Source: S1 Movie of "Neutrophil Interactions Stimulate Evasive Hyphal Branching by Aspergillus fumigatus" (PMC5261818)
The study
The authors built a microfluidic device that confines growing hyphae of this mould to parallel channels, so that single hyphae and human blood neutrophils can be filmed together over time.

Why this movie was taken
It is the general view of the basic assay. A. fumigatus (strain 293) expresses cytosolic EGFP (green); the paper treats loss of this signal as a sign of a breached hyphal wall. Neutrophil nuclei are stained with Hoechst (blue). Some magenta is visible; the caption does not name it (elsewhere in the paper magenta is CellROX, a reactive oxygen stain, so this is unsure here). Fluorescence is overlaid on transmitted light. Left: hyphal growth chamber, seeded with conidia the day before. Middle: horizontal interaction channels (10 µm wide, 675 µm long), each with seven round 50 µm "swarming chambers". Right: outer channel, where neutrophils were loaded. 10x lens, 37°C. Printed clock 0 to 185 min, 38 frames, so about 5 min per frame. Scale bar 100 µm.

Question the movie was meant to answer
How do hyphae and neutrophils each behave over time in the shared channels, and what, if anything, happens where they meet?

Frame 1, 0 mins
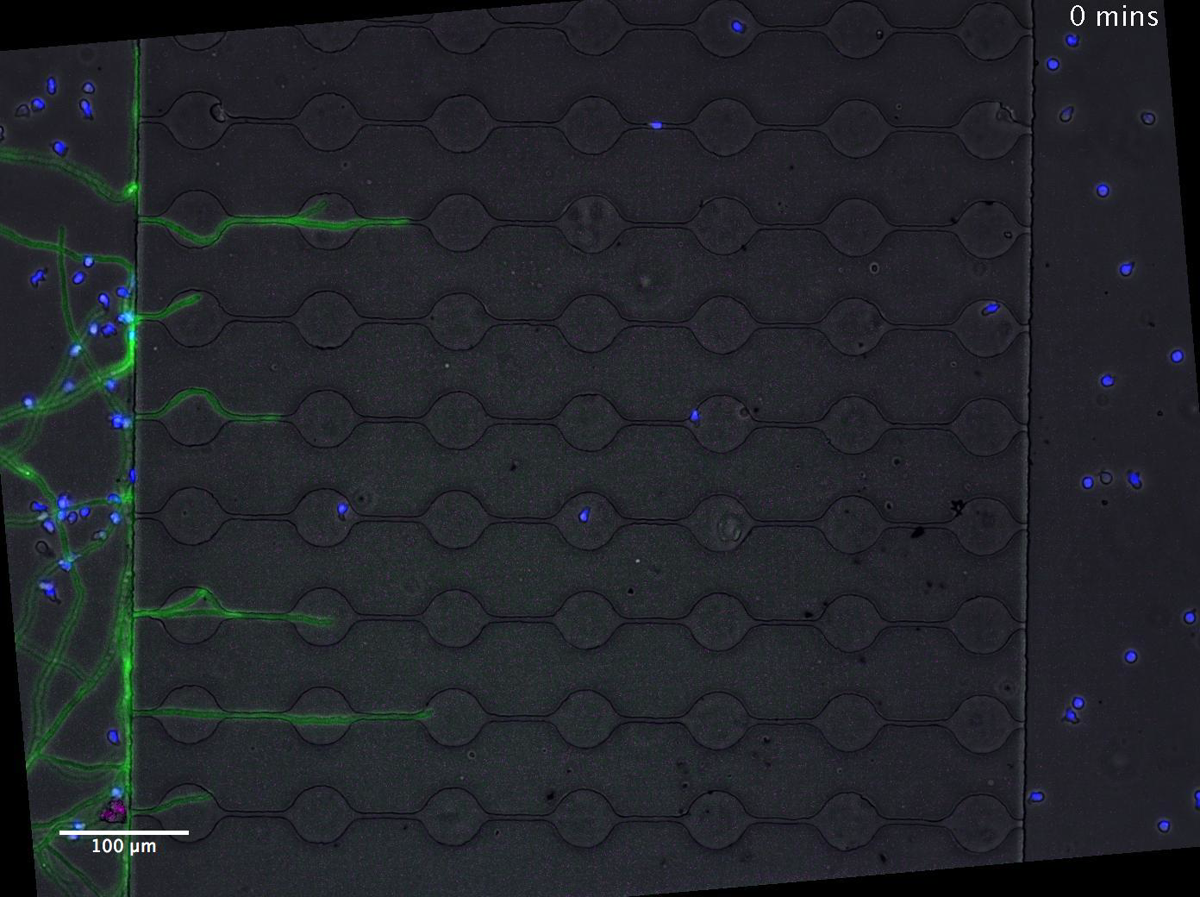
Two opponents share this device: a mould that invades by growing at its tips, and the white cells that hunt it. *A. fumigatus* hyphae are walled tubes that extend as turgor and secretory vesicles push out and build the apex, and they branch to make new tips. Neutrophils crawl by amoeboid motility and follow chemical cues. Hyphae are known to be too long to engulf, so neutrophils must attack from outside with oxidants and granule contents, often recruiting others into swarms. The assay asks whether neutrophils find single hyphae, and whether contact stops tip growth or breaches the wall and releases cytosolic EGFP.

The mould is already established. A branched mycelium fills the growth chamber, and hyphae have entered six channels, the longest reaching the third swarming chamber; their continuous EGFP suggests intact walls. Many neutrophils already lie among hyphae in the growth chamber, some against them near the channel mouths, so contact there predates this clock; how they arrived is not shown. Only a few occupy the channels, one squeezed long in a narrow segment, and none clearly touches a channel hypha. Cells in the outer channel are mostly round and scattered, probably not yet polarised. One magenta-positive clump beside the mycelium might mark oxidant production, but the dye is unconfirmed.

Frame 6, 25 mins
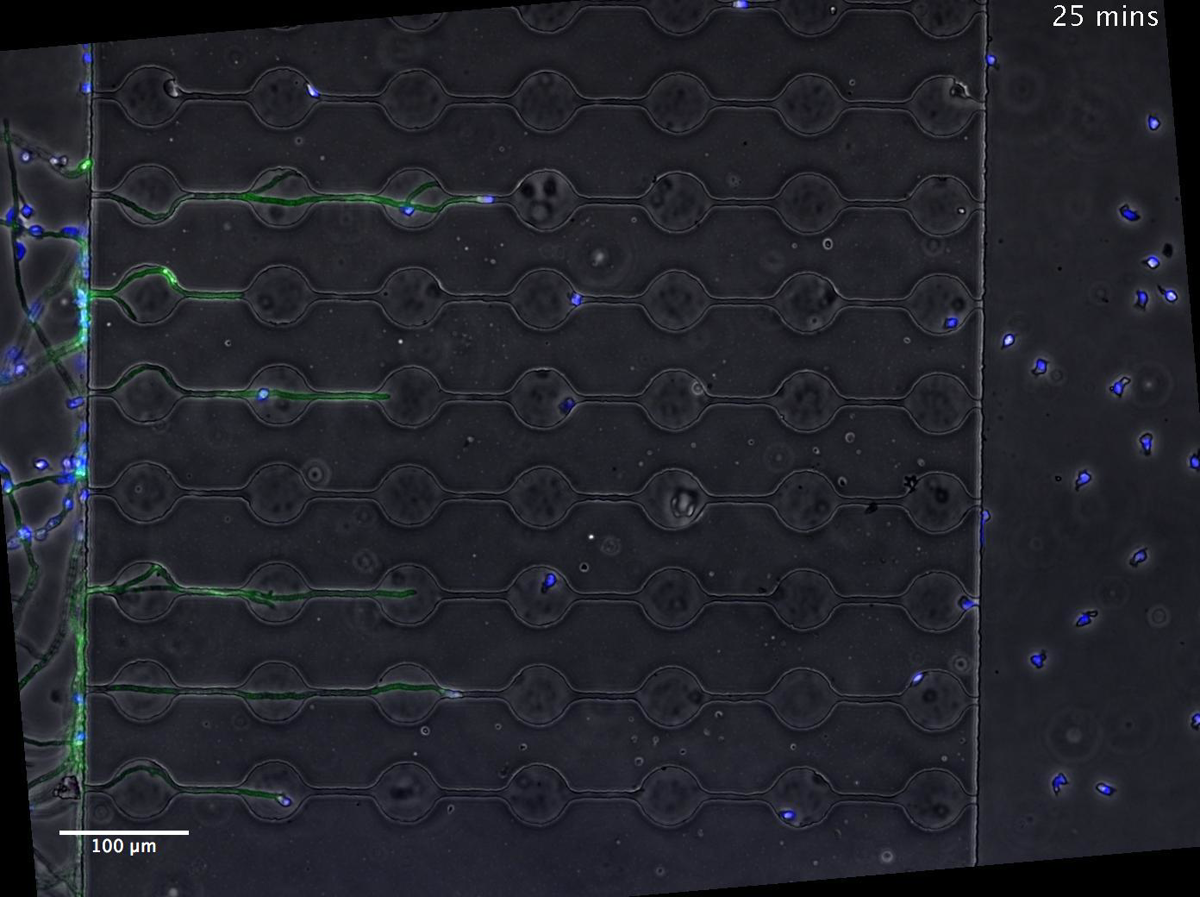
Both sides are now advancing and have met inside the channels. Hyphae keep extending at their apices, the fastest by roughly 100-120 µm in 25 min (4-5 µm/min), and branch inside the chambers. Neutrophils crawl much faster, some covering over 100 µm between 5-min frames, and now sit on four channel hyphae, three with a cell at the tip. Outer-channel cells have become irregular and elongated, so they are probably now polarised.

Contact site may matter. A neutrophil has sat on one hypha in the second chamber since about 15-20 min, yet the tip beyond it has kept growing to the third. The hypha met head-on past its third chamber has barely advanced since 20 min, perhaps because contact disturbs apical secretion, though one interval cannot prove arrest. Chemotaxis is likely but unproven, since neutrophils also cross hypha-free channels. EGFP looks dimmer everywhere after the first frame, contacted or not, which suggests changed imaging rather than wall breach.

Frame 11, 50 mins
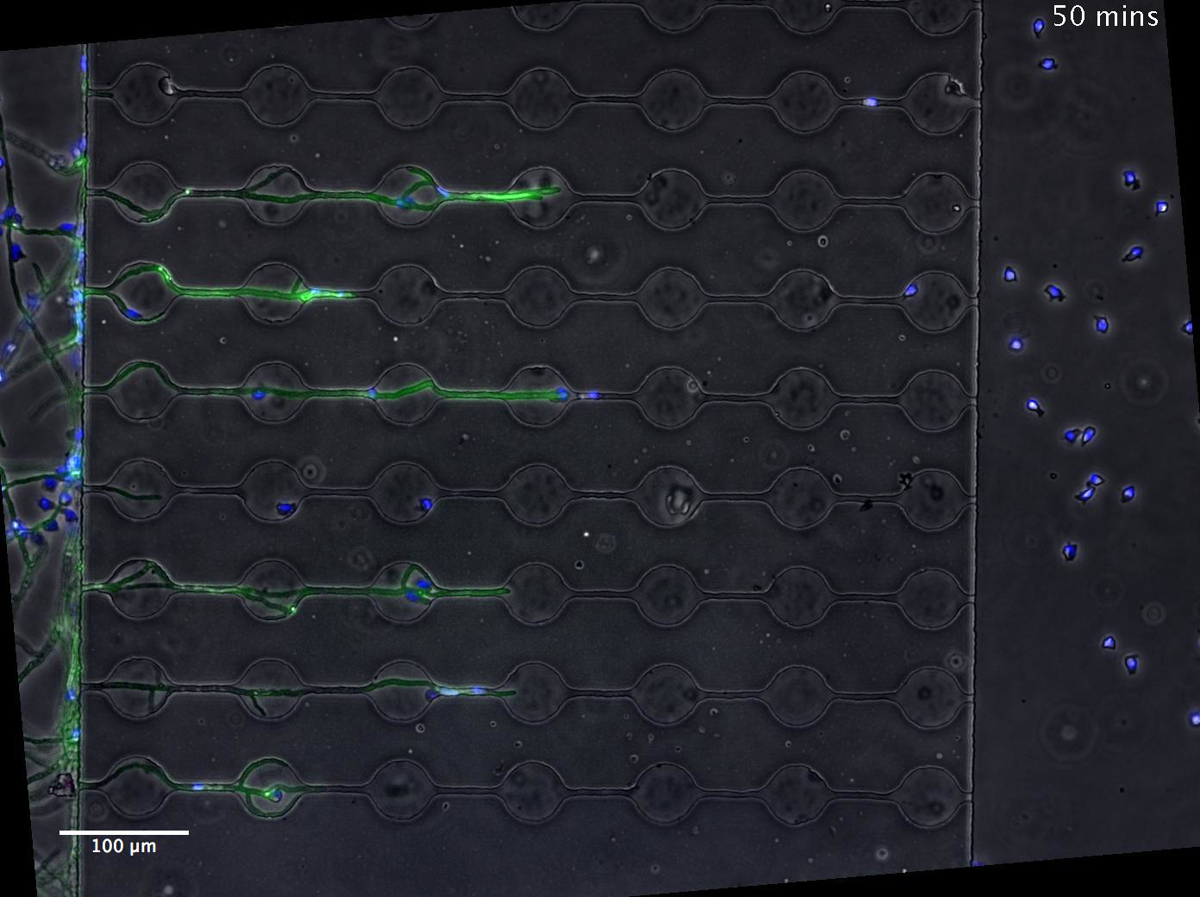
Tip contact now looks like a pause, often followed by renewed growth past the neutrophil. The three tips held in or just past the third chamber gained little for roughly 10-15 minutes, then extended again while neutrophils stayed on the hyphae just behind them. Whether the original apex restarted or a subapical branch took over is unresolved. Branching fits the two hyphae met at their second chambers, which form short branches around the contact. Contact probably disrupts apical polarity, letting the fungus set up a new growth site, but hyphae branch unprovoked too.

The hypha touched only along its sides is the control: it grew about 6-7 µm/min past two stationary neutrophils until another met its tip near the fourth chamber's exit, where it slowed.

EGFP persists along the contacted hyphae, so there is no sign of wall breach. Only one to three neutrophils gather per hypha, so no swarm has formed. Meanwhile, a new hypha enters a previously empty channel, with two neutrophils ahead of it.

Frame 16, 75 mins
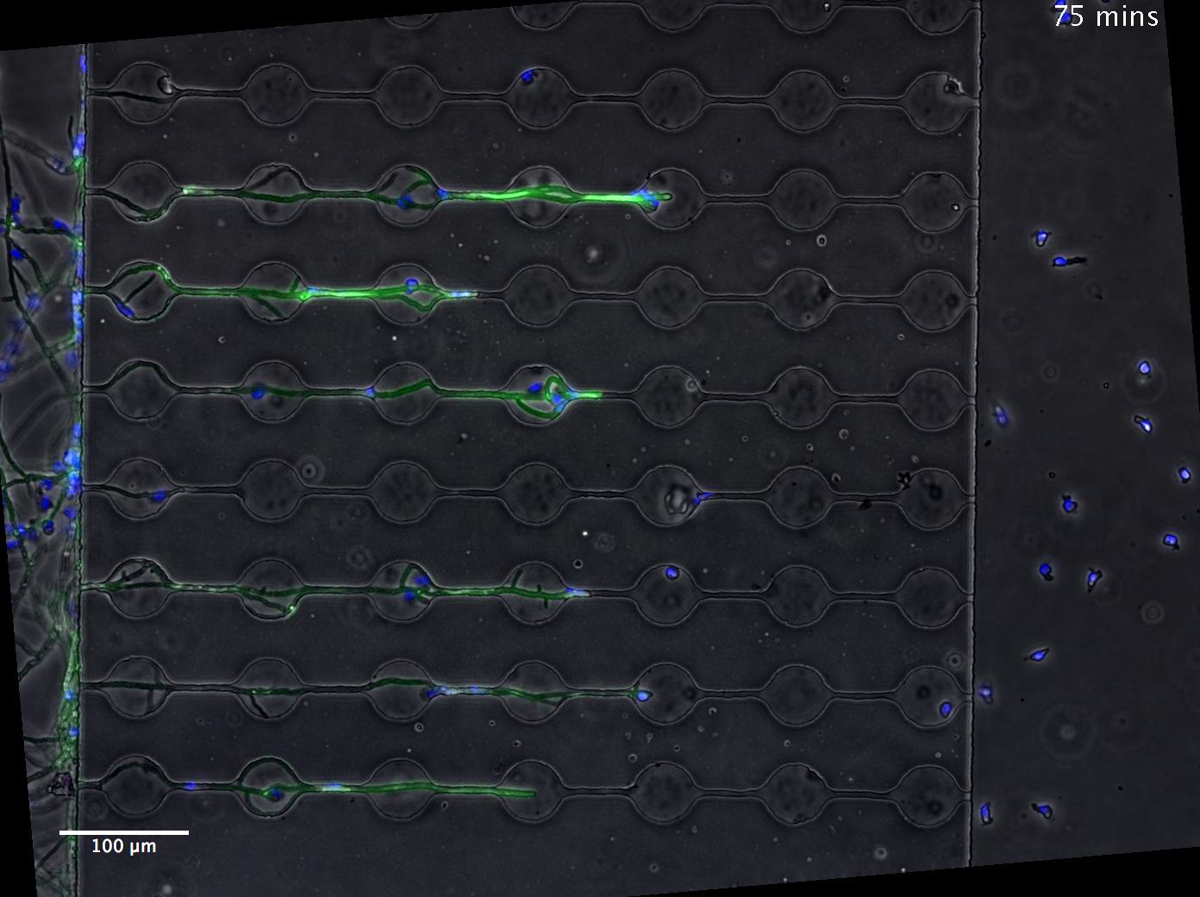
Meeting a neutrophil head-on now repeatedly halts apical growth, which strengthens the pause interpretation. One hypha grew about 55 µm in 10 minutes, then gained essentially nothing over the next 15 with a neutrophil at its apex; by 75 min, short side branches had sprouted behind it in the fourth chamber. Two others slowed sharply once neutrophils arrived at their tips around 65-70 min. In contrast, the lowest hypha, whose neutrophils now sit only behind its tip, kept growing at 6-7 µm/min.

The hypha stopped at the fourth chamber branched and curled around two or three neutrophils, and one tip escaped by 75 min. Contact may dismantle the apical secretion machinery. Rigid walls do this in *Neurospora*: the Spitzenkörper disappears after a near-orthogonal collision and two re-form in the daughter tips (PMC6613077). A neutrophil might therefore act partly as a plug.

The late-entering hypha grew only 2-3 µm/min until 55 min, then stopped once a neutrophil met its tip at the first chamber's exit by 60. Its terminal segment became irregular there, perhaps from local injury.

EGFP persists at most contacts and is dim in older segments, some with attached neutrophils and some without, so vacuolation or imaging may explain it. No swarm has formed.

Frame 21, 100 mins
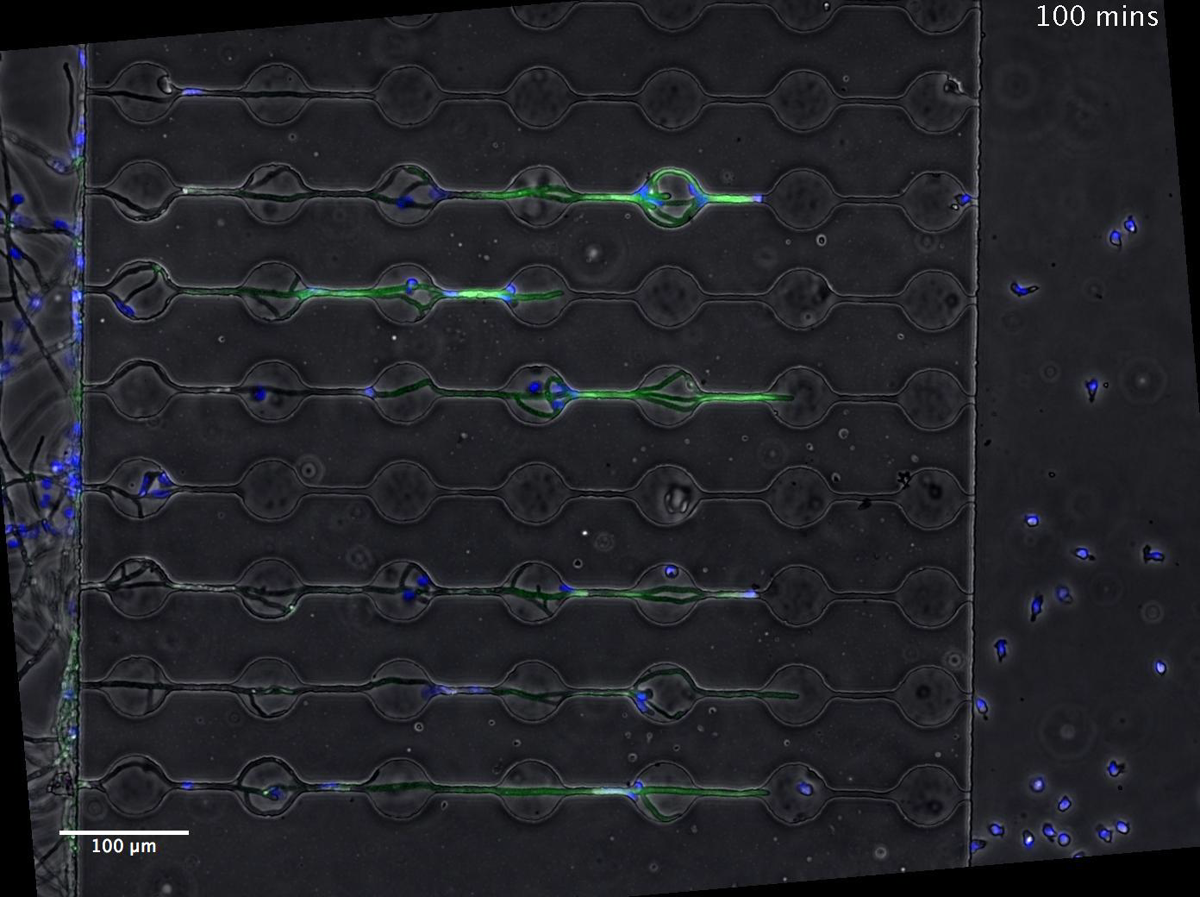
Confronted hyphae are mostly escaping by branching. Where neutrophils blocked the tip at the entrance to the fifth chamber, one hypha fanned out by 85 min, its branches curved around the chamber, and one left by 95 min, only to meet another neutrophil at its new apex. Another, caught at the same place at 75 min, had already put out a side branch by 80; this curved along the chamber wall and left by about 90, while the captors stayed on the original tip. A third crept at about 1 µm/min under tip contact, then resumed at about 5 µm/min, leaving its neutrophil behind.

Contact is not the whole cause: one hypha split three ways on entering the fifth chamber with no neutrophil at its tip. Release from confinement, or delayed signals from cells farther back, may contribute. The fastest hypha met neutrophils around 90 min, branched, and lost little time.

EGFP is now fading in older segments, with or without neutrophils attached. Wall breach is possible, but a field-wide loss of detected signal, vacuolation, or cytoplasm moving tipward with septa protecting live compartments also fits. There is still no swarm.

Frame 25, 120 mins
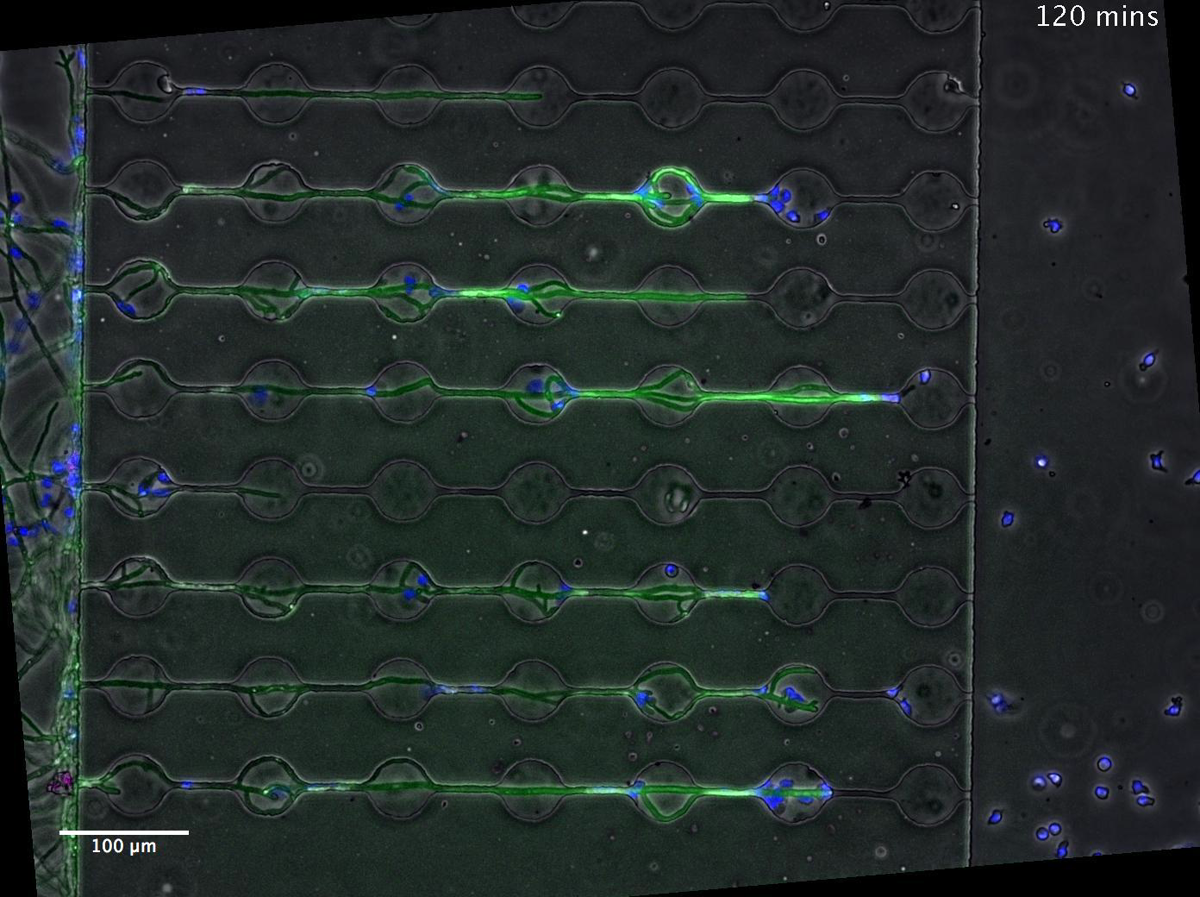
Neutrophils are now gathering in groups. In the lowest channel, a hypha grew about 40 µm in 5 minutes into the sixth chamber, then stopped by about 110 min as roughly five or more cells converged from ahead and stayed. A smaller cluster formed at the tip stalled before the sixth chamber in the channel second from the top. These are the first local swarm-like groups: relay signalling such as LTB4, known from other work, is plausible, but the dense supply nearby could suffice.

Contact just behind an apex also halted growth. In the channel second from the bottom, a neutrophil settled there at 105 min; a side branch budded by 110 and curved around the chamber, and the original tip forked by 120. That sequence supports disrupted apical polarity. Tips free of neutrophils still grew 6-7 µm/min, and a hypha held in the first chamber sent a tip to the second.

Older segments show EGFP again as the background brightens too, so the earlier fading was at least partly imaging, weakening the case for breach.

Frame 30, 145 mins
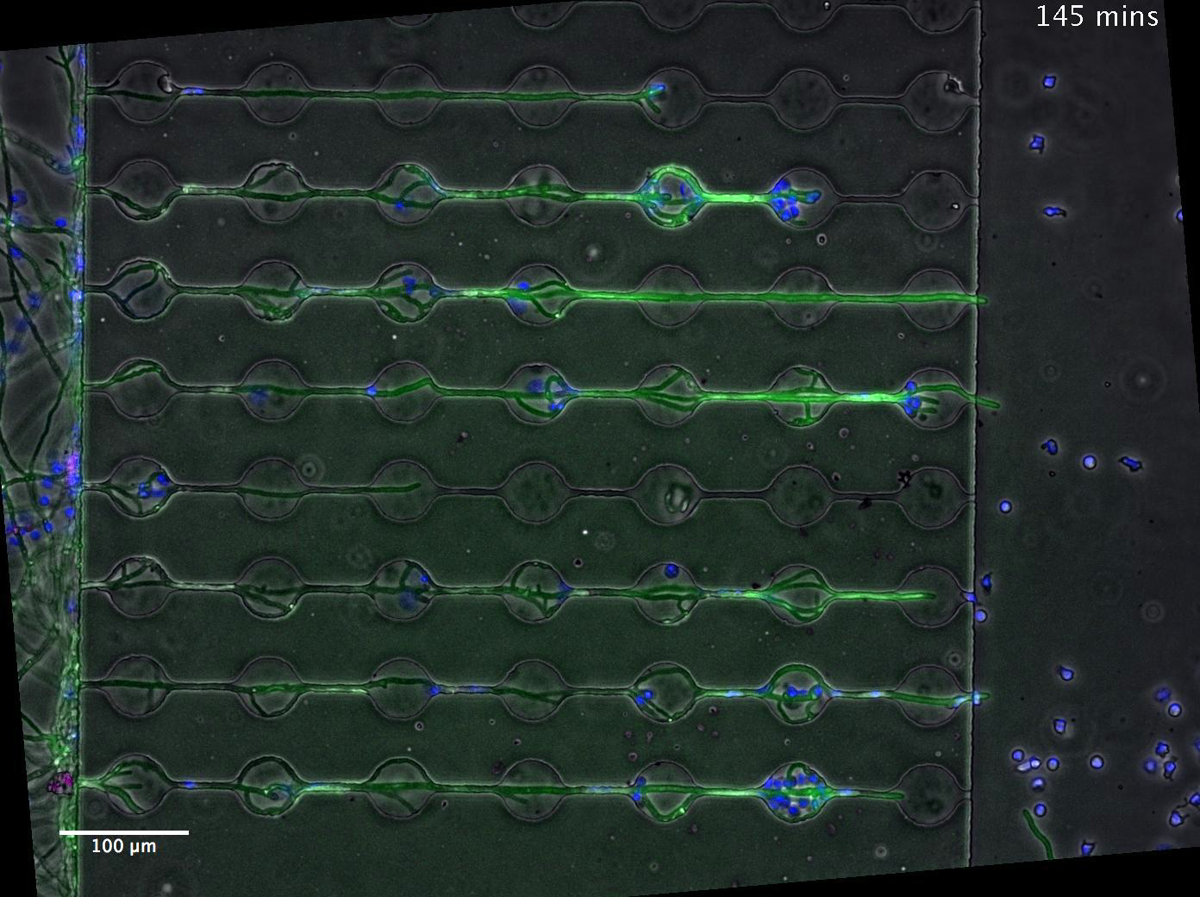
Branching is now carrying the fungus past its attackers, even where neutrophils have massed. In the lowest channel the cluster grew to roughly ten or more cells, yet a tip left it by about 135 min and reached the seventh chamber. The hypha held at the seventh chamber's entrance slipped past its captors by 135 and reached the outer channel. The hypha third from the bottom, blocked at the sixth, forked by 125 and moved on. One cluster still slows its hypha to about 40 µm of gain.

The top channel shows the sequence cleanly: the apex grew about 6 µm/min, stopped when a neutrophil met it near 135, and had forked by 145. An unopposed tip grew about 7 µm/min to the outer channel.

One neutrophil may have killed a branch while dying. In a first chamber it had sat there since about 50 min; between 130 and 135 its compact nucleus vanished, while the adjoining branch lost EGFP and it and the chamber gained weak Hoechst signal. A neighbouring hypha kept its EGFP. DNA release with a local wall breach fits, though neither is proven. Elsewhere, two attached nuclei abruptly spread and dimmed around 120-130 min, resembling chromatin decondensation.

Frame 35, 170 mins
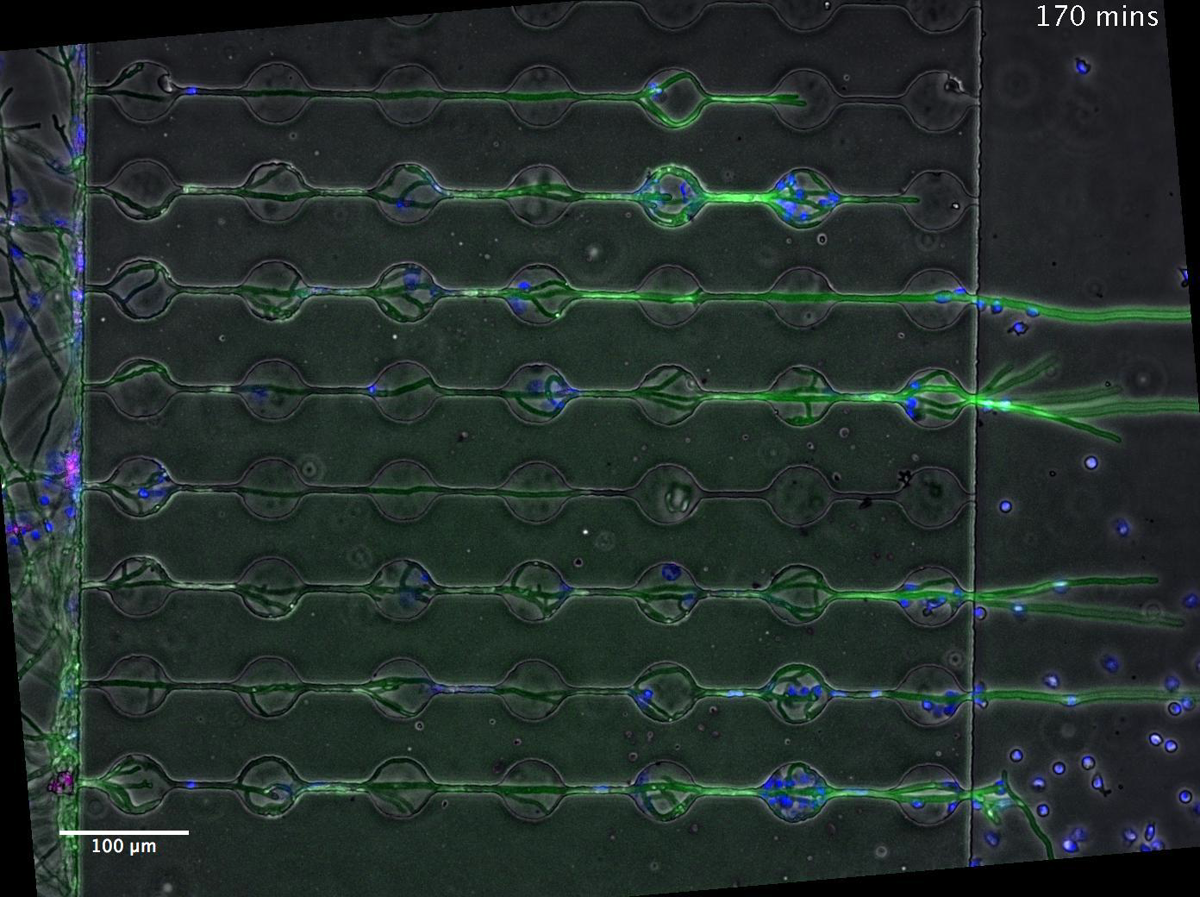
The fungus is now escaping into the outer channel, where neutrophil contact seems to hold it back less. Leading tips there extend at about 8 µm/min. In the channel second from the bottom, a neutrophil sat at the emerging apex at 150-155 min, but the tip outgrew it without an obvious stall and left it attached to the flank. Perhaps the narrow channels make contact effective by forcing head-on meetings that a tip cannot slide past.

Branches, many formed where neutrophils sat, now multiply the breakout: several tips fan from the mouth of one channel and two from another, while neutrophils collect on older segments in the seventh chambers. The top hypha's branches bypassed its neutrophil and resumed at about 6 µm/min. The lowest hypha is the exception, becoming a short, bushy tuft among neutrophils at its exit, although a second hypha arriving there blurs which one branched.

The hypha slowed by the sixth-chamber cluster has also left it and reached the seventh chamber. More neutrophil nuclei have swollen, including a rounded cell in a fifth chamber that was not on a hypha when it swelled, so contact is not required. EGFP persists along the escaping hyphae, arguing against widespread wall breach.

